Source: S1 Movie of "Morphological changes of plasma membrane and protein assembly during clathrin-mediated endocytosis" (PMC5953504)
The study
The authors combine high-speed atomic force microscopy (AFM), which scans the cell surface with a fine tip, with confocal fluorescence microscopy, to follow plasma membrane shape and protein localization together during clathrin-mediated endocytosis in living cells.

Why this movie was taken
It is part of the basic description of live hybrid imaging, with no inhibitor or knockdown. A living COS-7 cell (monkey kidney, fibroblast-like) expressing EGFP-tagged clathrin light chain a is imaged in serum-containing medium at 28 °C. Top left: EGFP-clathrin fluorescence (green). Top right: AFM image of the cell surface in grey (darker is presumably lower). Bottom left: overlay of the two, aligned by the position of the AFM tip. The bottom right is empty. Each panel covers 6.0 × 4.5 µm. Images were taken every 10 s; AFM and confocal scans are not perfectly synchronized within a frame. There is no printed clock or scale bar.

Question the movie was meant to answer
How do clathrin spots and the shape of the membrane surface change over time, and how, if at all, do they relate in position and timing?

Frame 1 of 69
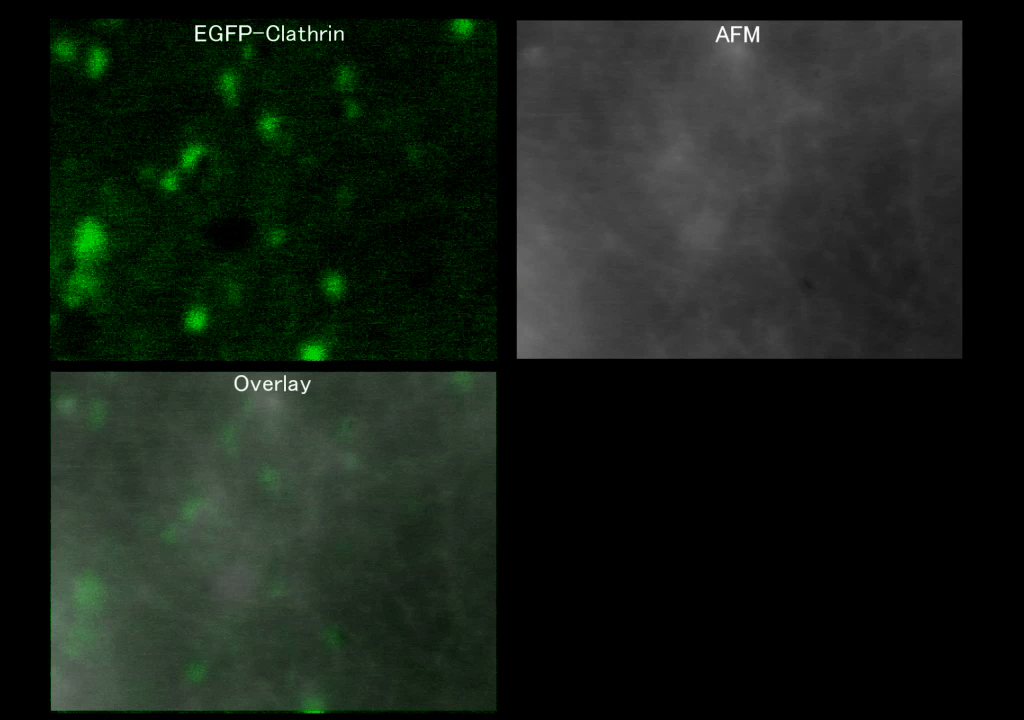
The system is the upper plasma membrane of a living COS-7 cell, where clathrin-mediated endocytosis takes in cargo such as receptors. Adaptors recruit clathrin triskelia (three heavy chains, each with a light chain) to the inner face. The lattice helps bend the membrane into a pit, then dynamin, often with actin, cuts the neck, and the freed vesicle sheds its coat. In other mammalian cells this usually takes tens of seconds to minutes, so 10 s sampling should catch it. EGFP reports coat assembly and loss, while the AFM tip reports whether the outer surface is open; the experiment asks how the two line up.

The cell already holds clathrin assemblies of varied brightness, probably coats of different size and age, plus larger patches that may be clusters or plaques. One small depression in the low part of the membrane lies almost on a clathrin spot, consistent with an open coated pit. Most other spots have no clear opening, so they may be flat or shallow coats, closed pits or internal clathrin. Near the centre, a raised area overlies a zone lacking even diffuse EGFP, perhaps an organelle pushing up the membrane. Faint surface ridges probably reflect cortical actin. A single frame cannot give timing.

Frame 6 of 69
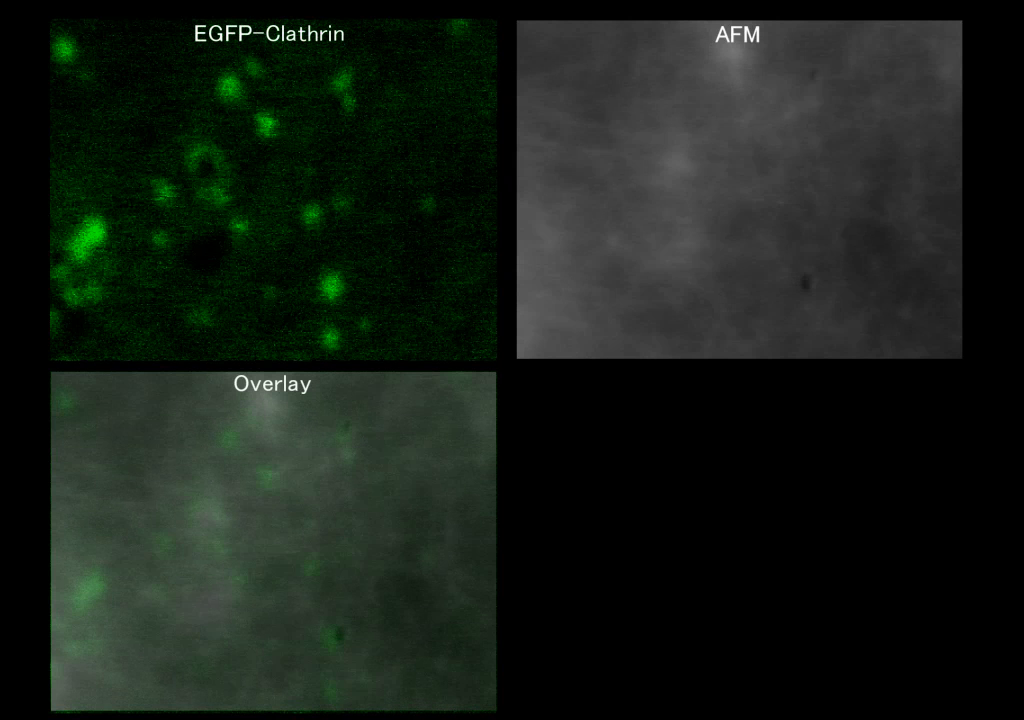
The clathrin population turns over within 50 s while one coated site keeps its assembly and opens to the outside. In the low part of the membrane, the depression beside the persistent clathrin spot becomes darker and wider while EGFP stays bright, as expected of a coated pit growing before scission. A fainter depression has appeared beside a clathrin spot near the top, probably another pit.

Elsewhere, two lower spots and one at the upper edge fade, while a new spot forms below the main pit. None of the fading spots showed a clear opening, so uncoating after closure, abortive disassembly or departure from the focal plane all remain possible. The large patch at the left persists, suggesting a longer-lived cluster or plaque.

Near the centre, the EGFP-free zone shifts and its overlying bump flattens and shifts with it, strengthening the organelle idea. Just above, clathrin gathers into a ring of about 0.5 µm around a dark core beneath another bump: too large for a typical coated vesicle, so probably clathrin on or around an endosome.

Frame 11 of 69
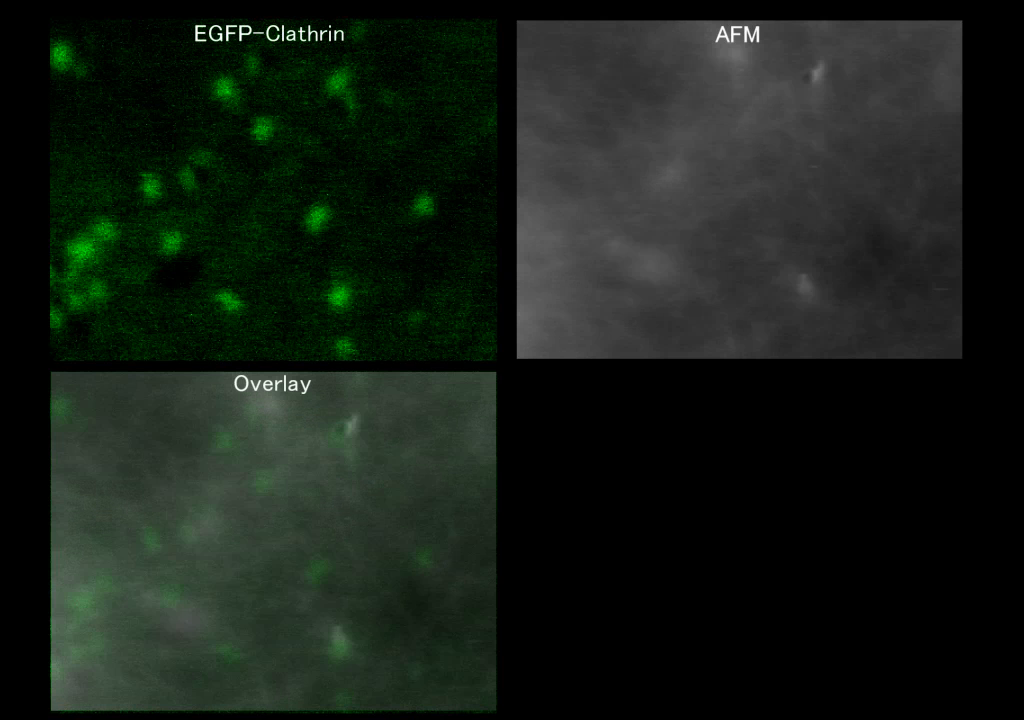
The main coated pit appears to be closing, with a local membrane swelling covering its mouth while clathrin is still on. Its opening keeps deepening as a raised lip forms on one side; within about 10 s the lip has replaced the hole with a bump, now somewhat smaller. EGFP does not fall at closure but brightens by about a quarter as the bump forms, so the coat outlasts the visible opening, and either more clathrin joins late or the coat shifts in the focal plane; scission and uncoating are not yet shown. Branched actin pushing up the membrane beside the neck probably drives this one-sided capping: in other COS-7 cells similar one-sided bulges at closing pits depend on Arp2/3 (PMC10393992). The tip could also be catching on surface material.

The second pit, near the top, grows a similar lip beside its clathrin spot but still shows a hole, which favours a shared mechanism.

Other coats have assembled without clear openings, including one at the right that brightened within 20 s and persists. The ring breaks up into fading pieces, and the large left patch splits, making a single stable plaque less likely. The EGFP-free zone and its bump again move together, further supporting an organelle beneath.

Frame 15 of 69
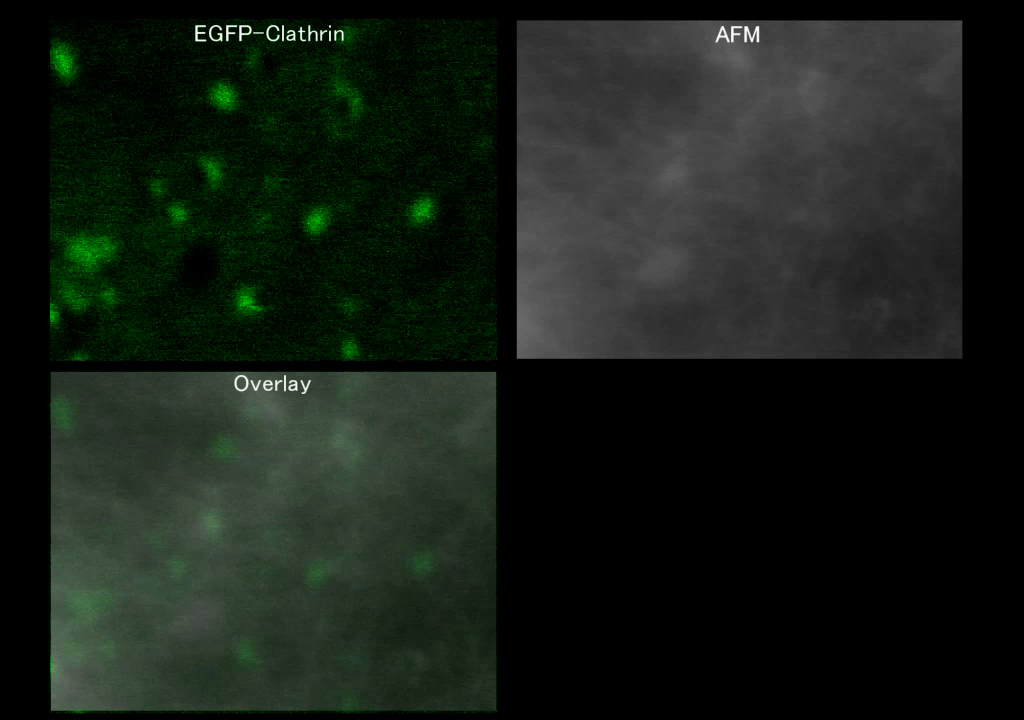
Two coated pits now finish the same sequence: the mouth is capped, clathrin is lost, and the membrane flattens without a hole reopening. At the main pit, EGFP drops sharply within 10 s while the cap shrinks, leaving a faint remnant. At the upper pit, the lip swells over the opening within 10 s, clathrin stays strong for about another 10 s, then fades as the cap subsides, leaving a curved fragment that was already beside it. This repeat makes tip snagging less likely as the cause of the caps. Scission followed by Hsc70/auxilin-driven uncoating probably explains the loss, though the vesicle could also leave the focal plane; actin in the caps remains a guess.

A third spot between the upper pits and the centre fades with no clear opening, so its fate stays ambiguous, while the central and right-hand coats persist.

The former ring's pieces did not simply fade, as I suggested: one forms a crescent beside a dark core, then a compact spot under the bump, consistent with clathrin on a moving endosome.

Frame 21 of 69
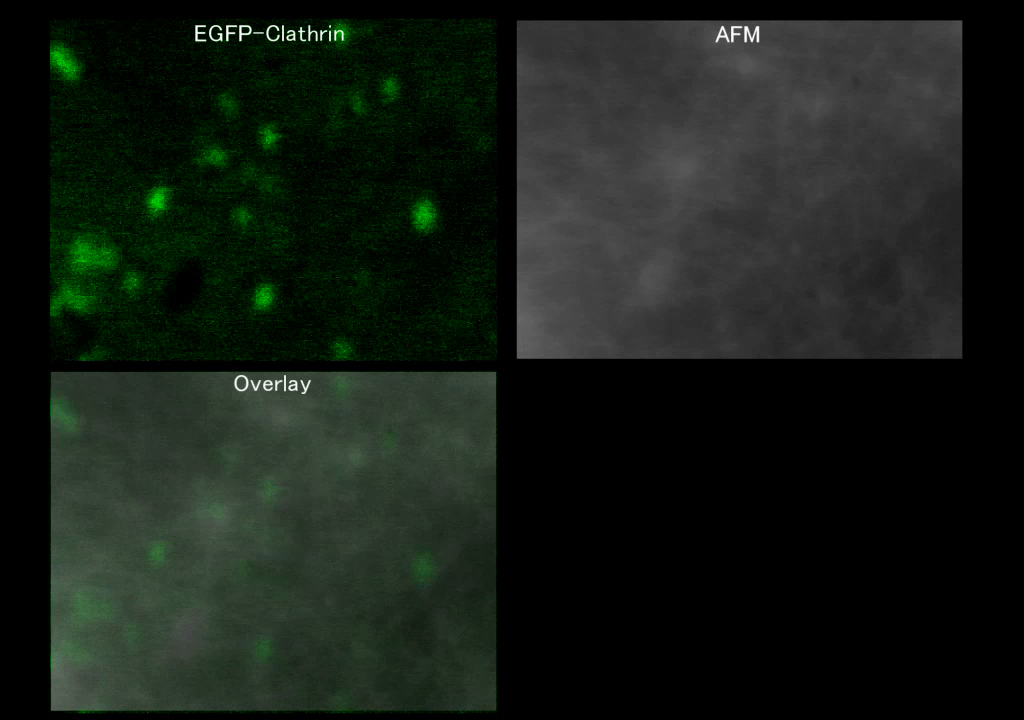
A new coated pit opens within 10-20 s of its clathrin appearing. Near the upper right, a faint EGFP spot becomes detectable, a small, sharp depression then forms almost on it, and EGFP continues to strengthen while the mouth stays open. Clathrin therefore leads, but the opening is already present with the coat still partly built. That order fits a lattice that starts flat or shallow and bends while still growing, although a narrow early opening could have been below the tip's resolution.

The central coat, stable until now, loses most of its clathrin within about 10 s and leaves only a fading trace. No clear opening or cap marks this loss, so internalization is not shown. The right-hand coat persists, again without an obvious hole.

Left of centre, one of two neighbouring spots brightens as the other fades, leaving a single bright spot; fusion of clathrin-bearing endosomes or independent turnover could both explain this. Beside the upper bump, clathrin briefly arcs around a dark core, then weakens, still favouring an endosome. The EGFP-free zone narrows and tilts, and its bump narrows with it, as expected if a deformable organelle lies beneath.

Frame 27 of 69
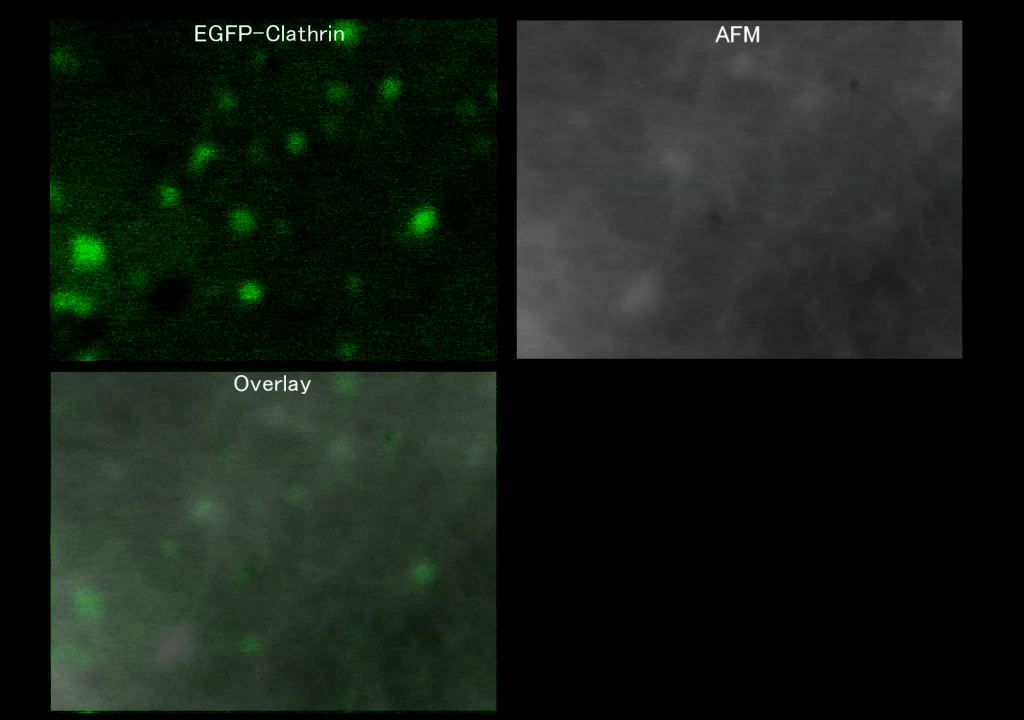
A second coated pit now repeats the order seen near the upper right: clathrin first, opening soon after. Near the centre of the imaged membrane, a spot that was only just building gains a faint depression almost on top of it at the start of the interval; over the next 50 s the mouth deepens while EGFP settles at a moderate level. The upper-right pit also stays open, its mouth darker and its EGFP brighter, so neither pit has capped. This favours a lattice that starts shallow and bends while triskelia are still being added, rather than one that completes itself flat, although an opening narrower than the tip can resolve could still come earlier.

Other clathrin behaves differently. The bright spot left of centre disappears within 10 s, then small spots come and go there without a hole, and another above the centre wanders by several hundred nanometres. Mobile endosomes or carriers are likelier than pits. The left patch condenses into a compact spot.

The EGFP-free zone and its bump shift together by about 0.25 µm, further supporting a moving organelle.

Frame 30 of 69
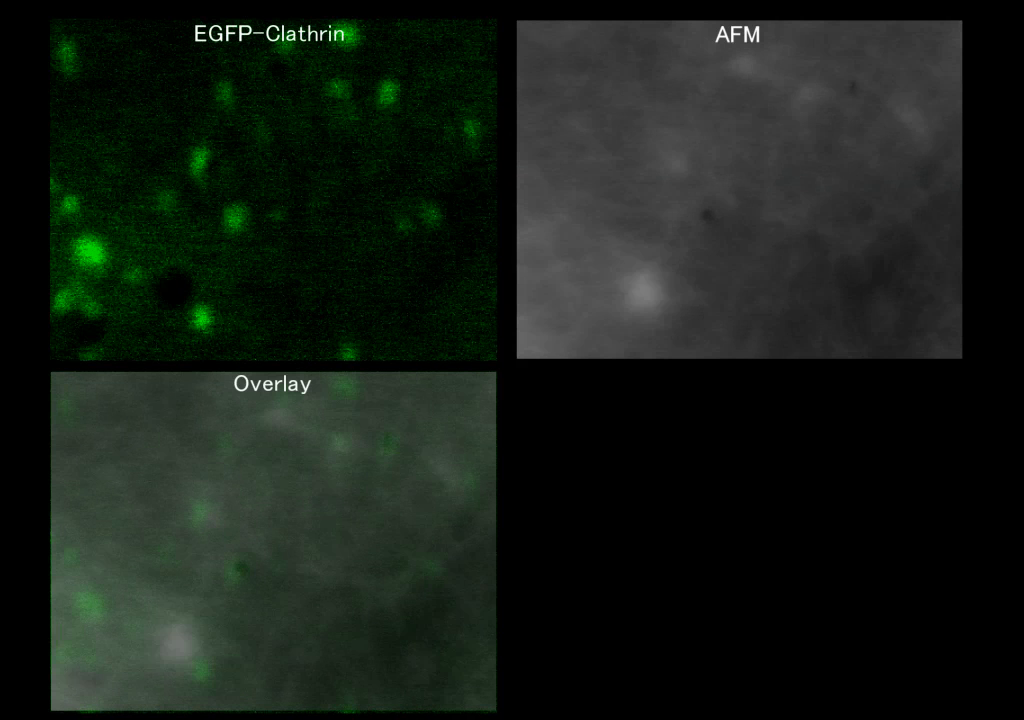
The two open pits keep their coats and neither is capped. At the central pit the mouth becomes darker and sharper and EGFP strengthens, consistent with a lattice still growing and deepening. The upper-right mouth looks shallower for a single scan and then largely recovers while its clathrin stays strong, so it is best read as still open.

The long-lived right-hand coat comes apart over about 30 s, dimming first and then leaving two weak spots. No hole or cap accompanies this, so piecemeal disassembly or loss from focus fits better than a clear scission. The wandering spot above the centre disappears within 10 s, also without an opening.

The EGFP-free zone rounds up as its bump becomes compact and much higher in the last 10 s, probably an organelle pressing harder against the membrane. A bright clathrin spot travels about 0.7 µm to its edge, mostly in the last 20 s; this looks more like a mobile endosome or carrier than an anchored pit, and contact with the organelle is unproven.

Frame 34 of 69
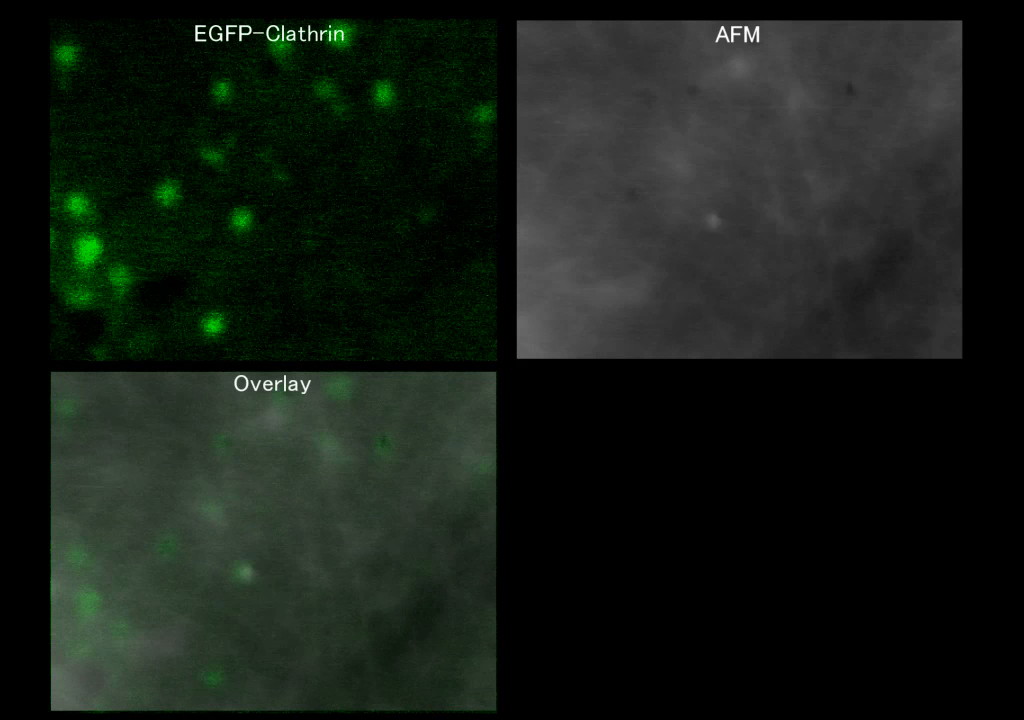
The central coated pit now closes by the capping sequence seen at the two earlier pits. Its mouth stays open beside strong clathrin, then a raised lip forms on one side and within about 10 s a small, sharp bump replaces the hole. EGFP is still bright, so again the coat outlasts the opening; scission and uncoating have yet to show. A third one-sided cap, with its lip on the opposite side of the mouth from the first two, makes a local, clathrin-linked process likelier than tip snagging, with actin assembly still my guess.

Two more pits seem to be starting. Left of centre, a faint spot strengthens over about 20 s before a slight depression appears on it; near the top, a coat already in place gains a similar faint dip. Both fit clathrin first, opening later. The upper-right mouth remains open over bright clathrin.

The tall bump collapses within about 10 s as its EGFP-free zone elongates, consistent with an organelle relaxing beneath the membrane. The clathrin spot at its edge slows and separates slightly.

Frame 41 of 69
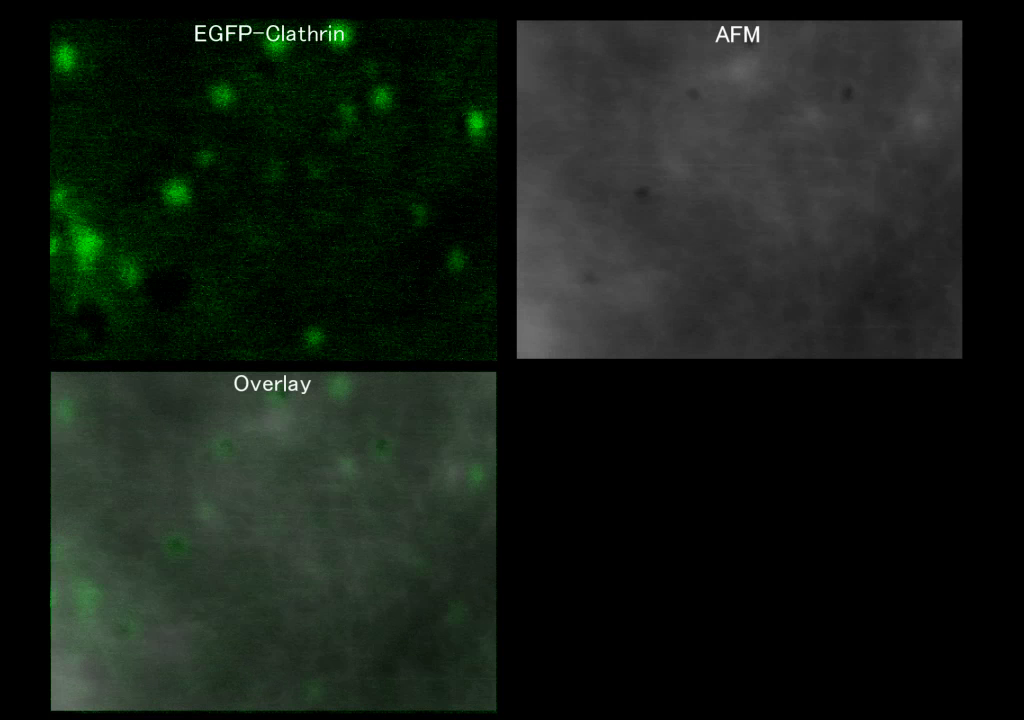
The central coated pit completes its sequence: its cap shrinks as EGFP drops, and within about 30 s both are gone and no hole reopens. This is the third cap-then-clathrin-loss event, again consistent with scission and uncoating, though neither is directly resolved.

Meanwhile, the two suspected pits prove real. The one left of centre opens into a dark mouth as EGFP strengthens, and the one near the top deepens over a steady coat. A further faint depression appears at the lower left on a clathrin spot that was already there, another case of clathrin first, opening later. The upper-right pit remains open and uncapped, so pits differ widely in how long they stay open.

Near that pit, a clathrin spot and the bump above it shift together by about 0.2 µm, probably a clathrin-bearing endosome pressing on the membrane. At the right edge of the imaged membrane, another bump moves inward by about 0.3 µm and a bright clathrin spot joins it there, probably a similar mobile body. The bright lower spot beside the EGFP-free zone vanishes within 20 s without an opening, more like a carrier leaving focus. The EGFP-free zone rounds up again, but its bump stays low, so its outline alone does not predict how hard it pushes.

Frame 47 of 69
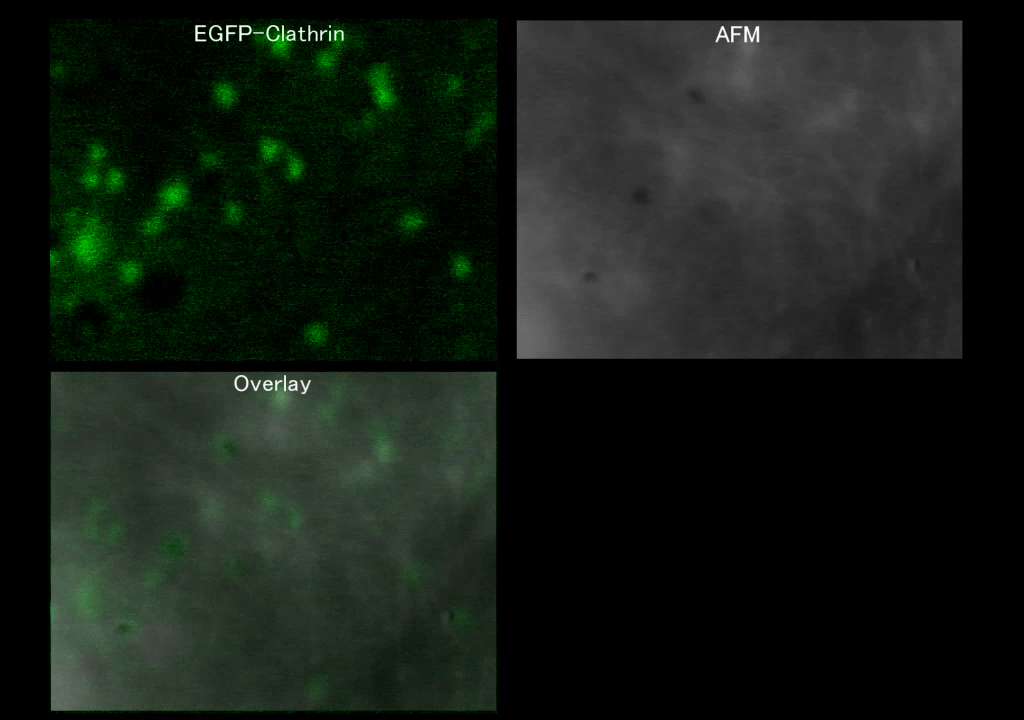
The upper-right coated pit, open for about 260 s, now closes by the same capping sequence. A lip rises beside its dark mouth, a compact bump replaces the hole within about 10 s, and the bump then subsides. Clathrin brightens slightly through the closure, so the coat again outlasts the opening and uncoating has not been shown. This fourth one-sided cap, on a much older pit, suggests that closure is a brisk late step however long the pit stayed open; actin is still only my guess as its driver.

At the lower right, a clathrin spot strengthens before a small hole with a raised edge appears about 0.1 µm to one side, probably a new pit. Unlike at the earlier pits, the raised edge is there from the start, so a lip alone need not mean that closure is imminent. The other three pits remain open over their coats, the lower-left mouth becoming darker.

Several other spots brighten near the centre without clear openings, so they may be shallow coats or carriers. The left patch streaks, then sheds separate spots within about 30 s, which favours mobile clathrin-bearing endosomes over a fixed plaque.

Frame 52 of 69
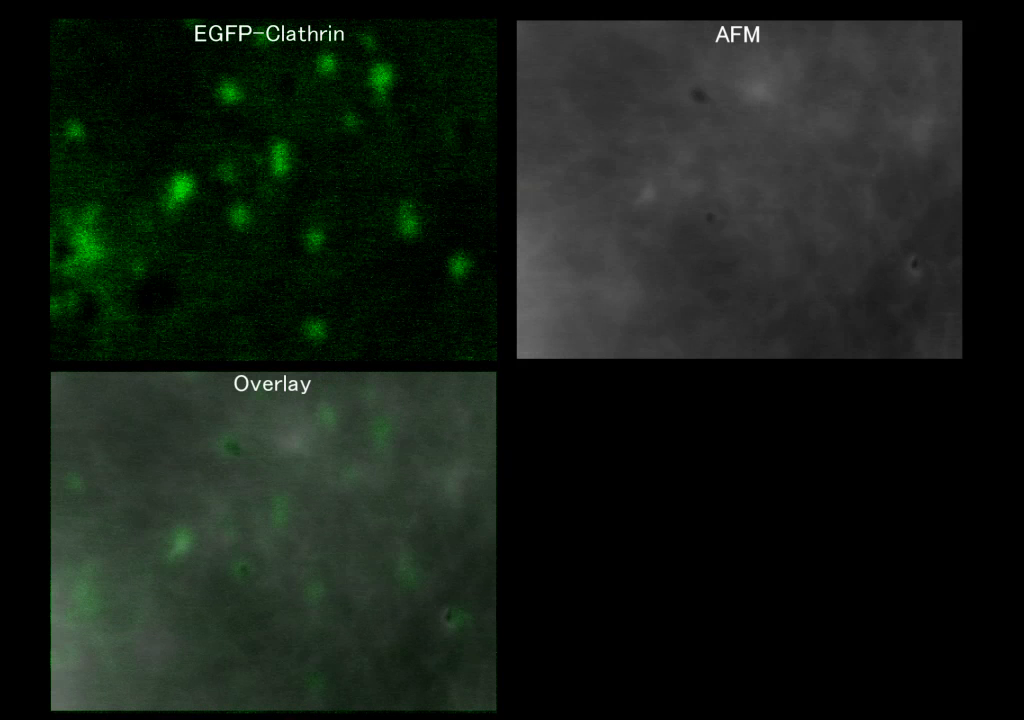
Two coated pits now close by the capping sequence, and two clear their clathrin. The lower-left mouth gains a lip, a bump replaces the hole within about 10 s, and the membrane then flattens as EGFP fades almost to nothing over about 20 s, again consistent with scission and uncoating. At the upper-right pit, capped earlier, clathrin fades from the pit's own position over about 30 s while a spot about 0.25 µm away stays bright; that neighbour had appeared before the cap, so it is probably a separate assembly. The pit left of centre closes about 10 s after the lower-left one: a lip rises beside its hole, then a bump covers it and starts to shrink while clathrin brightens further, so its uncoating is still to come.

Near the centre, a clathrin spot already in place strengthens as a faint dip on it becomes a small, sharp hole, another case of clathrin first. The lower-right pit keeps its hole and raised edge, which sharpen. The top pit also stays open.

Above the centre, two clathrin spots merge, break up and re-form within tens of seconds without an opening, more like mobile endosomes than anchored coats.

